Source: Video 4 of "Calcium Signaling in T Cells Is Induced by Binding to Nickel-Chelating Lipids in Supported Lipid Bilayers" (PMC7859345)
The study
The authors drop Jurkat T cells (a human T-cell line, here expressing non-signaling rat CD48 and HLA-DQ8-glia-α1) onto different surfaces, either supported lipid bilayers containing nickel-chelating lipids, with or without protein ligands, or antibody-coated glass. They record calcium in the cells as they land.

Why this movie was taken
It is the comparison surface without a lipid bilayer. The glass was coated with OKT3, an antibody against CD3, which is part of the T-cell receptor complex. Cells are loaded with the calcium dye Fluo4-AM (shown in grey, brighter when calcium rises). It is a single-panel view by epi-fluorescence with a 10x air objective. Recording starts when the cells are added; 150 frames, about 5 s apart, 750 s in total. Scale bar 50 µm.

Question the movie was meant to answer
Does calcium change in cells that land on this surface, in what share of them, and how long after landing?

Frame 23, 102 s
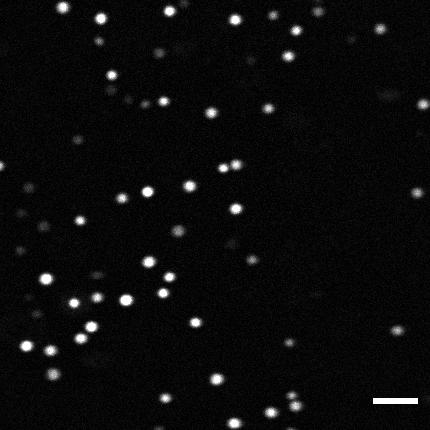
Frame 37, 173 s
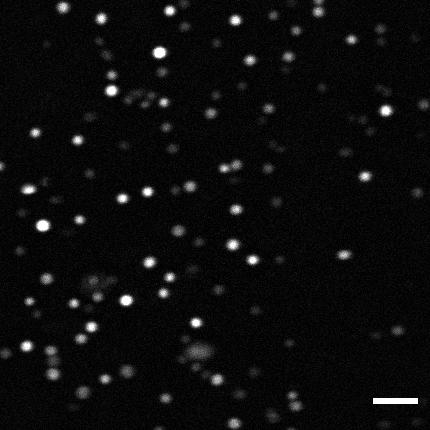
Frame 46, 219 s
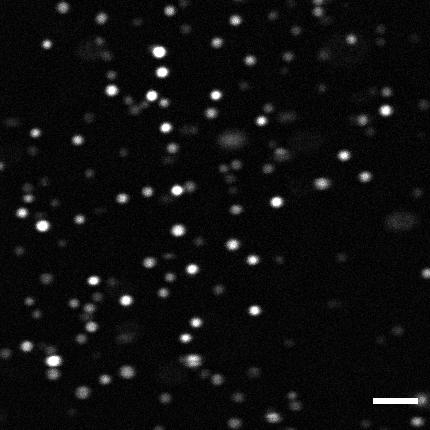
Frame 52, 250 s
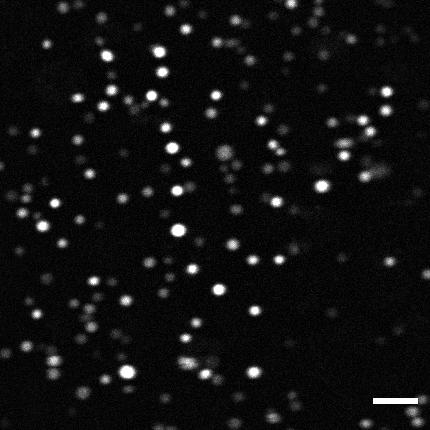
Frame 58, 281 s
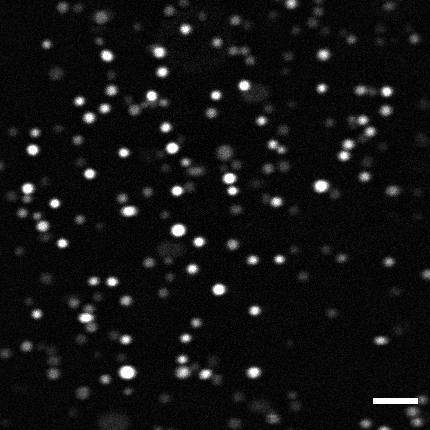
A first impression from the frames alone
Wide cells form a distinct class: intermediate signal on landing, a long wait, then the brightest and longest rises. Seen in the frames: the central cell lands at about 230 s with intermediate signal and fires at about 357-367 s. A second cell follows nearly the same course: intermediate at 82 s, unchanged through 214 s, very bright by 235 s and high for well over a minute. The lower-left cell is intermediate at 168-189 s and very bright by 235 s. The upper-left cell is very bright at 342-403 s and then fades into a visibly wide dim disc. The notes treated the central cell as a one-off and read intermediate arrival as possible pre-raised calcium. Established: epi-fluorescence adds up signal through cell thickness, so a bigger cell with more dye looks brighter at rest. Inference: these may be large (G2/M, polyploid or tight-doublet) cells whose landing signal is mostly size. Their long waits would fit a larger volume needing more engaged receptors or IP3 to reach threshold, and their long plateaus would fit a low surface-to-volume ratio that slows calcium export. If so, cell size sets part of the delay and duration spread.

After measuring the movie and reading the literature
Bigger T cells look brighter, not slower
A few unusually wide T cells glow more as they land and look brightest when they fire, but across 141 measured cells in this movie width did not predict how long a cell waited and was at most weakly linked to how long its calcium stayed up; most of the "brightest" look comes from size and clipped pixels.

What could not be tested comes first: there is no second OKT3 movie, no ratiometric dye and no DNA stain, so cause is out of reach. What can be tested is whether wide cells behave differently in time.

A Jurkat cell that lands on anti-CD3 glass usually rests for a minute or two before its calcium jumps. The first reader saw a few wide cells that seemed to land brighter, wait longer, then give the brightest and longest rises, and proposed that size sets part of the timing.

All four cells are there. Three of four are size outliers (5.0-5.9 px against a median of 3.35), in the tail of a single hump rather than a second class. Among 141 round cells that landed and later fired, the median wait is 92 s, near the paper's roughly 100 s. Width strongly predicts integrated landing signal (rho 0.67), so the measurement works, but not wait (rho -0.12, p 0.17). Two of four named cells waited about 145 s; two waited 66-76 s. Of ten cells wide at landing and when settled, five waited longer than the median. None of five bilayer movies shows a width-delay link. Shifts of about 10 s per SD could be missed.

"Brightest" is mainly clipping. All four cells saturate; after de-clipping one of four is exceptional, while clipped area and time grow with width. This is not the whole story: de-clipped peak rises weakly with landing width here (rho 0.21) and with width in Video 2 (rho 0.36). "Longest" holds for one of four; the overall trend is weak (rho 0.21, p 0.02) and vanishes with landing width.

Bright landing is the real feature in three of four cells, and size does not fully explain it: they are 1.6-3.1 times brighter than expected for their width and rise only 3.3-3.6-fold where 6.7 is typical. Calcium already raised at landing is the simplest guess, but evidence is mixed. The central cell's recovery is ordinary at 25 frames, low fold partly follows from high landing signal, the bleaching control moves the other way in Video 9, and the OKT3 control is not clean. Outside the hand-picked cells, only one of seven wide cells shows the pattern.

The source paper's figures and text contain no size analysis. The nearest opened paper, PMC5199124, reports ATP calcium states independent of cell size. What remains is a small negative: in this movie, large cells glow more but do not wait longer.

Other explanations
1. Size sets delay (reader): about 5%. FOR: 2 of 4 waited about 145 s. AGAINST: 2 of 4 did not; rho -0.12 in 141 cells; 5 of 10 wide cells above median; 0 of 5 other movies. An effect below about 10 s per SD, or one confined to the 3 largest cells, cannot be excluded.
2. Low surface-to-volume ratio slows calcium removal: about 10% as a weak effect. FOR: rho 0.21 (p 0.02), wide bins 168-189 s, Video 6 trend. AGAINST: landing width rho 0.08; 5 of 10 wide cells above median; the widest named cell decays faster than average (122 s); null in the other tested movies.
3. Landing brightness purely size: about 25%. FOR: rho 0.67; the upper-left cell fits (0.97 of expected, fold 5.9). AGAINST: 3 of 4 exceed the width trend. That trend itself is shallow (about width^0.6).
4. Doublets: not excluded at 10x. Named cells look round and single (a check gallery). Some other wide fits are merged neighbours (track 1152: 3.47 px at landing, paired later).
5. Higher dye load: predicts landing and peak raised together. Partly fits the second cell (3.1x, 1.6x), not the central (2.1x, 1.0x) or lower-left (2.4x, 1.2x). Dye saturation is untested.

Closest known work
PMC5199124 (opened, passages): calcium states in response to ATP are 'not dependent on cell cycles, cell size'. Same kind of negative; different stimulus, not landing T cells. PMC3893272 (opened, passages): Jurkat on anti-CD3-coated surfaces with Indo-1; heterogeneous amplitude, onset and pattern; CD3 level did not shift the anti-CD3 threshold; passages read do not relate it to size. PMC5511169 (opened, passages): CalQuo2, Jurkat and 10x Fluo-4, landing-to-flux time; no size analysis in passages read. PMC3784497 (opened, passages): T-cell calcium barcoding; size used for tracking masks. PMC7859345: source paper. What is left as new: only a small negative, no width-delay link in landing Jurkat cells.

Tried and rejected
Wrong first coordinates, discarded. LoG tracker split wide saturated cells; replaced. Clipping handled by fitting unclipped pixels only. Elongated fits (>1.4) dropped as likely doublets. Landing time as confounder: partial correlation with delay -0.07. Second cell counted twice in a check, corrected in a check. Frame differences show no repeated frames. OKT3 never-firing bleaching control attempted and not usable. Not possible here: DNA stain, ratiometric dye, size-sorted cells.

